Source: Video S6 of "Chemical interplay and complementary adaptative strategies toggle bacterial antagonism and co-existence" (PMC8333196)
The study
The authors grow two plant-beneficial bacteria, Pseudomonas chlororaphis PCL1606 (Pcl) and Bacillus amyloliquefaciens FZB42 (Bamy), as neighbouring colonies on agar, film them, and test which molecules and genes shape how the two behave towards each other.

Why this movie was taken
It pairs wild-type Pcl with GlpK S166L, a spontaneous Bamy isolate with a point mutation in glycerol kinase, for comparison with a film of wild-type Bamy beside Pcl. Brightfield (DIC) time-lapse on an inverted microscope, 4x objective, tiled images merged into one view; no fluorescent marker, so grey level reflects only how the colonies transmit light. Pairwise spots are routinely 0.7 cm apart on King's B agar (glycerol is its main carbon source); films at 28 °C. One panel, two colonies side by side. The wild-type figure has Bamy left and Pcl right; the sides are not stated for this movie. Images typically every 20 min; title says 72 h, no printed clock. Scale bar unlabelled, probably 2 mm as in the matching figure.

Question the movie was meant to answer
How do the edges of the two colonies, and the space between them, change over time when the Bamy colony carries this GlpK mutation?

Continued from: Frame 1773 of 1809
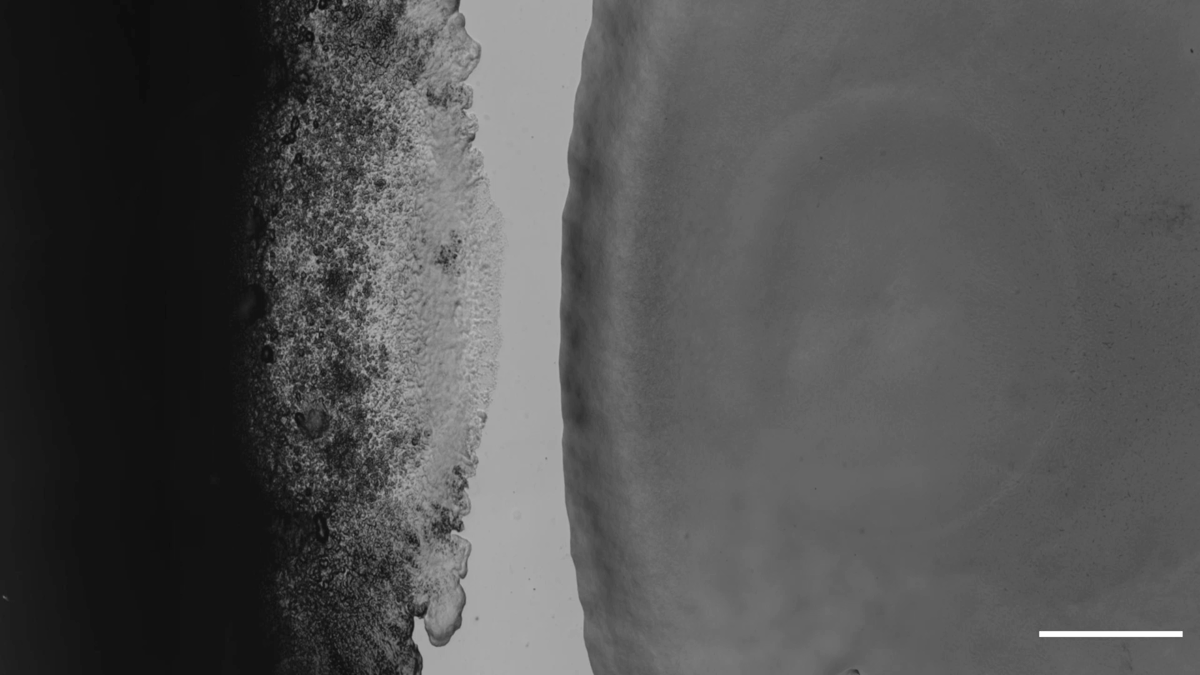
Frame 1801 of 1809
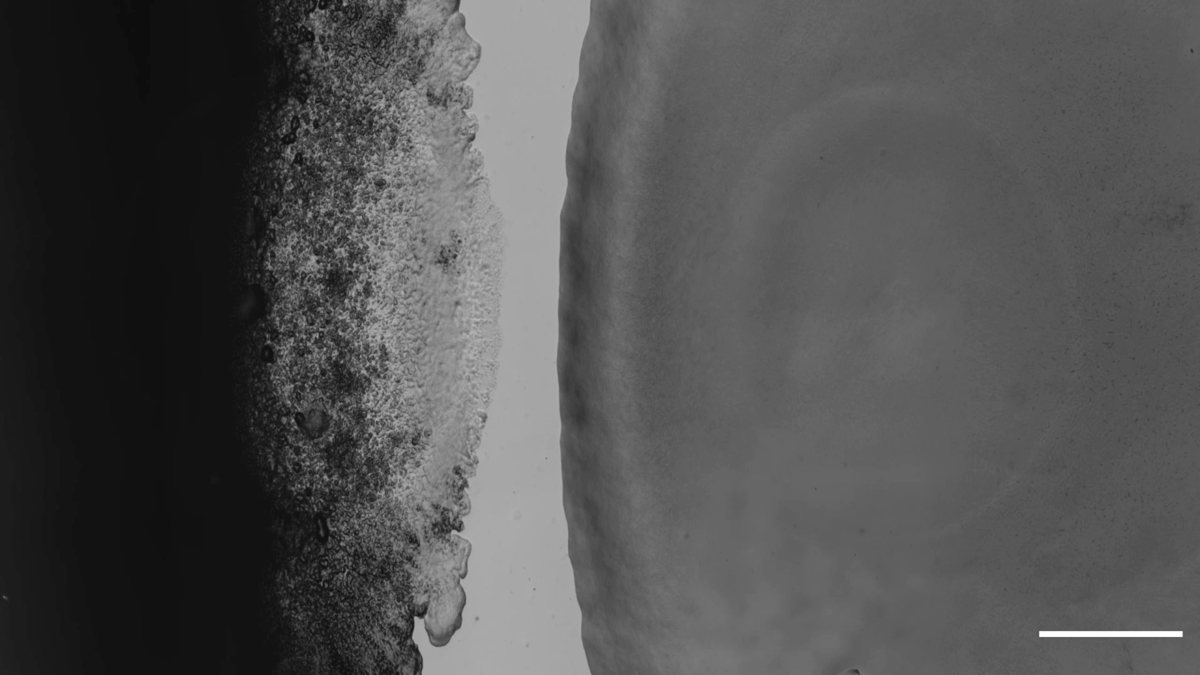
The system barely changes over this short interval, roughly an hour if 72 h is spread evenly. Pcl's facing edge creeps on by about 0.03–0.05 mm, and its margins toward both ends of the gap shift by a similar amount. That is near the limit of what can be measured, but it is in the same direction as the slow advance noted before. At face value the pace matches or slightly exceeds the previous interval, so Pcl's restraint is still easing rather than returning. Fading *Bacillus* products or outward flow of the thickened rim remain possible causes.

GlpK S166L holds its facing margin, pale strip, faded rim clump and dense front without detectable change. Pcl's approach to about 0.8 mm therefore provokes neither retreat nor fresh clearing. Near its close, the film shows a mutant thinned but not displaced on the side facing Pcl, with its dense body intact and no contact. How much of that persistence comes from the mutation needs the wild-type film.

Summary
Two colonies slow each other across agar without touching, probably through diffusible antimicrobials plus competition for glycerol and other nutrients. Times assume 72 h spread evenly over the film, whose 181 distinct images would then be 24 min apart (20-min steps would make it 60 h); distances assume a 2 mm bar.

GlpK S166L, identified by its clumped, chain-like growth, and glossy Pcl both left lag by about 4 h. By 5.5–6.5 h the mutant's far side was racing outward while its Pcl-facing edge stalled and stayed pale. From about 6.5 h Pcl's apron also advanced only about half as fast toward the mutant as away from it, though it alone was closing the gap.

From about 10 h the mutant's lawn thinned inward from the Pcl side, and its outward spread nearly stopped by about 16 h. The clearing front moved in by almost 2 mm, slowed, and stopped by about 40 h. Patchy lysis is likely but unproven. Pcl's facing edge was nearly locked at a gap of just over 1 mm between about 30 and 50 h.

After about 50 h inner thinned areas regained opacity while the mutant's outermost rim kept fading, and Pcl crept to a gap of about 0.8 mm by 72 h.

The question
The movie clearly answers how the edges and gap change. The mutant's facing edge stalls early and then neither advances nor retreats, although the lawn behind it thins and its outline fades (frames 161, 273, 853, 1313). Pcl's facing edge advances, nearly locks behind a thick ridge, then creeps again (853, 1801). The gap shrinks from roughly 3.2 mm to 0.8 mm, almost entirely through Pcl after the mutant stalls, and no contact occurs.

S166L does not prevent edge arrest or thinning, but beside the study's wild-type film the damage is milder. There, from a similar starting gap, the facing fringe dissolves, clearing crosses the whole inoculated area and runs about 9 mm inward by about 65 h, and the cleared zone keeps fading. Here the fringe persists, clearing stops about 3.5 mm from the edge, inside the inoculated area, and partly reverses. This fits greater tolerance, though each film shows one colony pair. A dense body beyond a sharp front occurs in both films, so it is not itself a mark of the mutation. Molecules and viability are not shown.

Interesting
1. Thinning stops, and opacity partly returns. Clearing halts by about 40 h, then inner islands and flanks re-thicken although Pcl moves closer, unlike in the wild-type film. Tolerant cells may regrow as Pcl's agent fades, or matrix or spores may add opacity; in related *B. subtilis*, sporulation rose to about 95% beside this Pcl strain (PMC6478825). Halting is certain; regrowth is only plausible. Test by viable and heat-resistant counts along a transect, live/dead staining, and retesting survivors beside fresh Pcl.

2. Dense patches outlast their surroundings. The rim clump, close to Pcl, loses most of its dark area between about 10 and 25 h but leaves a core after the lawn behind it clears. A clump at the wild-type facing edge also persists. High cell density or matrix could shield cells, or dead cells could simply remain. Confidence is low, since these are single clumps. Test by seeding clumps deliberately, using matrix-deficient strains and viability dyes.

3. Pcl's restraint is local and eases late. Its facing ridge steepens, then the edge creeps forward from about 50 h and gradually speeds up. In the wild-type film Pcl's facing edge instead stays fixed from about 40 h. *Bacillus* inhibitors may decay or be made less by the mutant, or accumulated cells may flow outward. The easing is clear, its cause unknown. Test with a bacillaene-deficient S166L strain, glycerol supplementation and imaging mass spectrometry over time.

